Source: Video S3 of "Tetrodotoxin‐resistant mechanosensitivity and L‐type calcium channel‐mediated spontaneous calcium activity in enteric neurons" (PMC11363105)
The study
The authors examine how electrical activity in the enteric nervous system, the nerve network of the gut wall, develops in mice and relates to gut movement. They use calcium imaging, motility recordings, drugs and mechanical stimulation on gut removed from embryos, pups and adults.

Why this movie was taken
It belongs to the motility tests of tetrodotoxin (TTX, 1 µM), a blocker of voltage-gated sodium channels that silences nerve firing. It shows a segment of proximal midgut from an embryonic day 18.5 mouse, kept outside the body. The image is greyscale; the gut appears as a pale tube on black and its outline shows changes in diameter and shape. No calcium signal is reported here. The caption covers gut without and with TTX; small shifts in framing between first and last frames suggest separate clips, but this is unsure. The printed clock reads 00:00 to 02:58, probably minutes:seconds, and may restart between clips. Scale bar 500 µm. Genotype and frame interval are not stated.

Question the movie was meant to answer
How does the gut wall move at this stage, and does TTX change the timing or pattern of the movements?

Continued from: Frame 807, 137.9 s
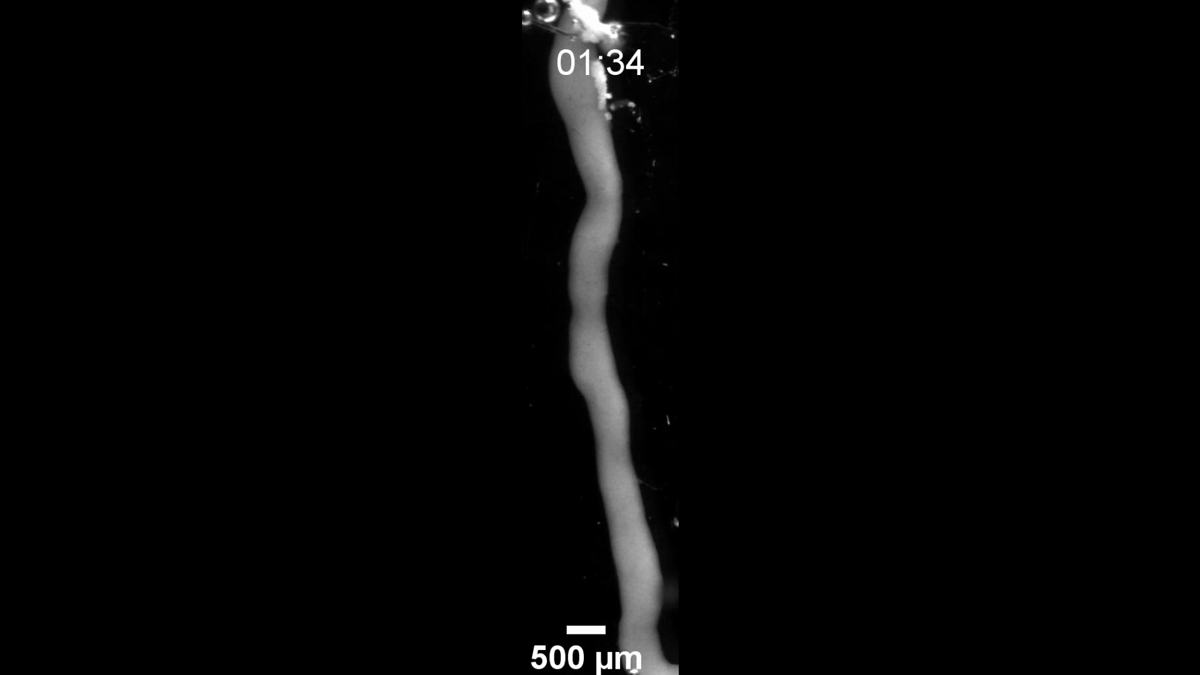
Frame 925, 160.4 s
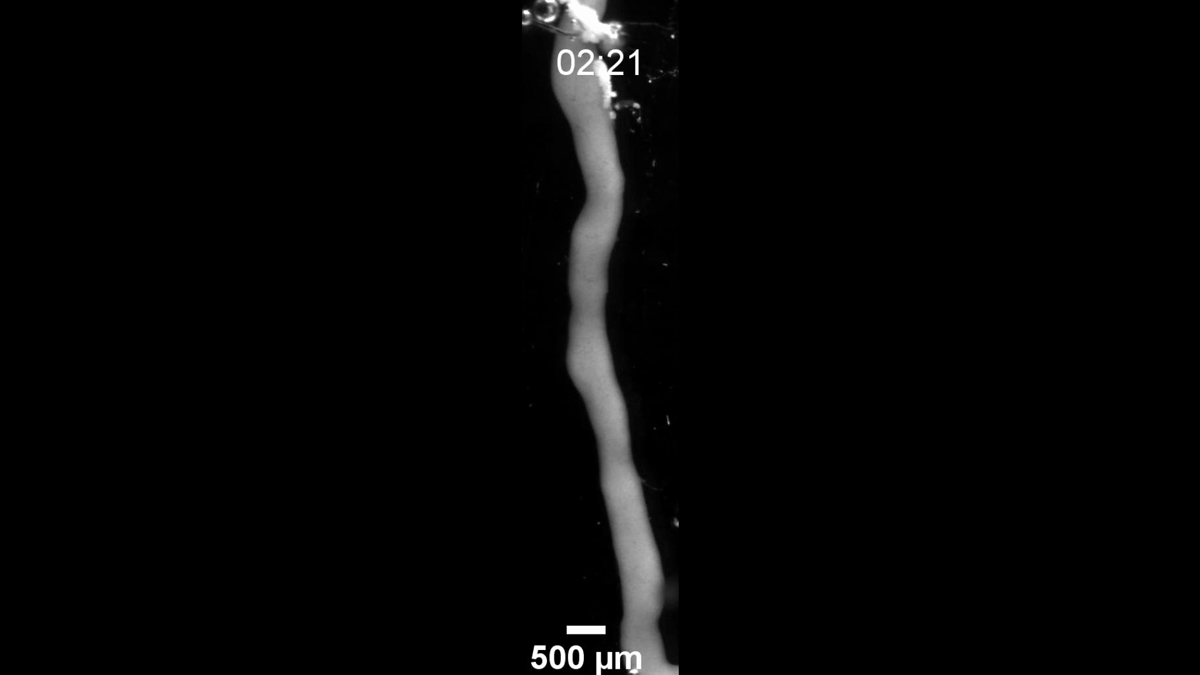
The circular muscle below the mid-tube shoulder keeps its regular beat under tetrodotoxin, so its source behaves like a local clock. Rings there come at about 01:36, 01:42, 01:49, 01:56, 02:02, 02:08, 02:14 and 02:21, close to 6.4 s apart or 9 per minute. The site just beyond follows about 2 to 4 s after most of them, so the two are probably coupled, though the short delay varies.

This is steadier than the baseline slow phase, when rings in the same stretch were about 7 to 11 s apart, wandered in direction and gave way to fast trains. No train has appeared in 2 min 21 s. Nerve spikes may therefore normally both hold back single rings and group others into trains, but this is a guess from one gut.

The wall between shoulder and neck fills as the neck tightens, probably with displaced fluid. The wall near the pinned end continues its own beat, and the narrow stretch above the shoulder barely moves, consistent with standing tone or resting shape.

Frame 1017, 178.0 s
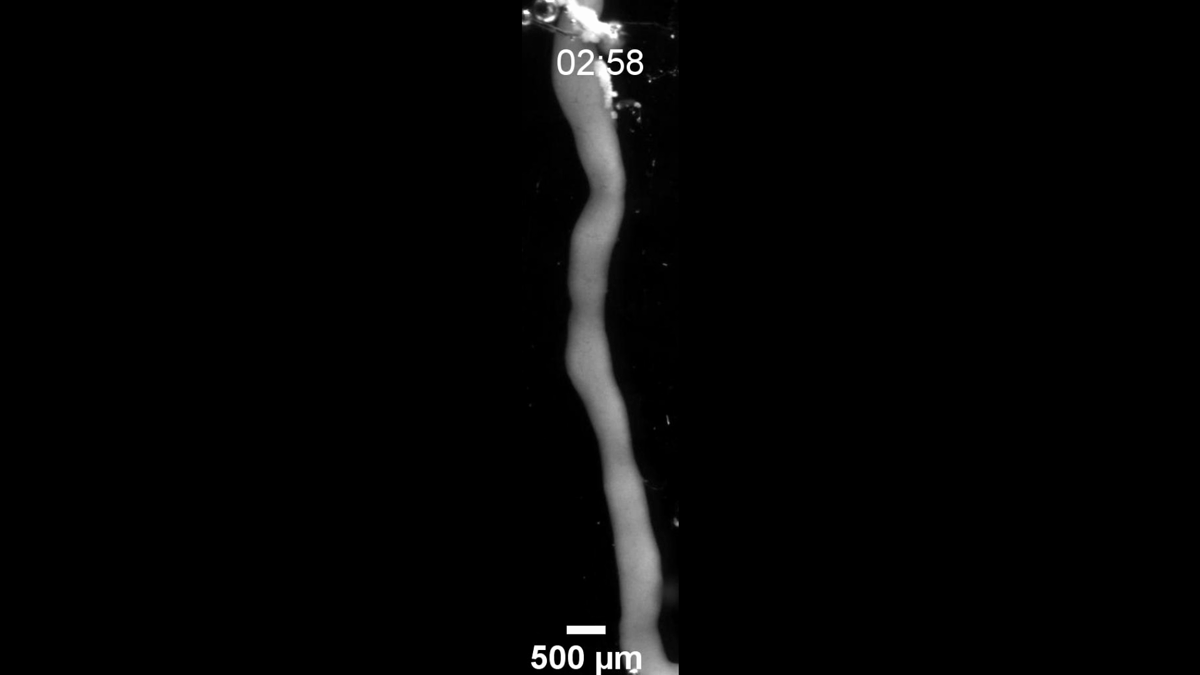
The circular muscle is still beating as the recording ends, with rings below the mid-tube shoulder at about 02:27, 02:33, 02:39, 02:46, 02:52 and 02:58, near 6.4 s apart. Through almost three minutes of tetrodotoxin the pace there changes little and no fast train appears, although a train began 57 s after the previous one ended at baseline. Muscle, possibly paced by interstitial cells, therefore probably makes the rings, while sodium-dependent nerve firing may be needed to gather them into trains and quiet phases.

That reading has precedent: in human fetal duodenum at 18 weeks, TTX removed quiescent periods and left constant motility (PMC10170115), and in adult mouse intestine it abolished contraction clusters (PMC7817771). It differs from the adult result in one way, because here the continuous rhythm is slow, about 9 per minute.

The middle of the tube remains bowed and its upper stretch nearly still. A drug effect on long-range spread is possible, but time, temperature, incomplete block or a long gap between trains could also explain the missing train in one preparation.

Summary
The embryonic midgut moves by squeezing its circular muscle in shallow rings. Calcium entry probably triggers each one, and electrical coupling probably spreads it along the wall. In the first clip, very probably the untreated baseline, two states alternated. Fast trains of travelling rings, about 20 to 25 per minute, ran until 00:17 and again from 01:14 to 01:53. In the second, many rings started in a lower-middle stretch and ran both ways, at about 0.5 mm/s late in the train. Between and after trains, isolated rings came mostly 7 to 9 s apart, moved at about 0.2 mm/s when they travelled, and had no fixed direction.

After the tetrodotoxin title, a second clip restarted at 00:00. The same lower-middle stretch now beat steadily every 6.4 s or so, about 9 per minute, for nearly three minutes. The wall near the pinned end beat separately, mostly 5 to 6 s apart, and no fast train appeared. The outer width never fell below about 0.38 mm in either clip; the lumen itself is not resolved.

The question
The movie answers this for one gut. Rings persist in TTX, so nerve firing is probably not required for contraction itself; muscle, possibly paced by interstitial cells of Cajal, is the likely driver. Ring depth in the lower-middle stretch is unchanged, about 30 µm or 7% of local width, while rings near the pinned end are shallower.

The pattern does change. Alternation between fast trains and slow rings is replaced by one regular slow rhythm whose rings spread about a millimetre. Nerve spikes may therefore group contractions, as in adult mouse intestine, where TTX abolishes clusters but spares the contractions (PMC7817771), and in human fetal duodenum at 18 weeks, where it removes quiescent periods (PMC10170115). Neurogenic motility is reported to emerge at E18.5 in mouse small intestine (PMC10170115). Limits are two baseline trains, one preparation, unstated exposure time, and no washout or proof of nerve block.

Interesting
First, the lower-middle stretch leads rings in fast trains, in slow phases and in TTX. A strand attached to the wall marks the same place in both clips, so it is probably a local pacemaker or a more excitable patch of muscle. Confidence is fairly high for the site and low for its cause. Muscle and interstitial-cell calcium imaging, or cutting the segment out, would test this.

Second, in TTX the tube bows sideways by up to a third of a millimetre, although the surrounding specks and its ends have not moved. Its path is about 1 to 2% longer and its mean width about 5% smaller. Raised circular tone after loss of inhibitory nerves could squeeze it longer, since circular contraction lengthens embryonic gut (PMC8206791); relaxed longitudinal muscle or slow drift are alternatives. Confidence is low. Tracking length and width through wash-in, washout and a vehicle control would decide.

Third, the rhythm left in TTX is slow, near the baseline slow phase, not the train rate. If muscle alone set the train rate, blocking nerves might have left continuous fast rings, as it does in adults. Excitatory nerve input may therefore help start trains at this age; this is a guess. Blocking acetylcholine receptors and nitric oxide synthesis separately would show which nerves matter.

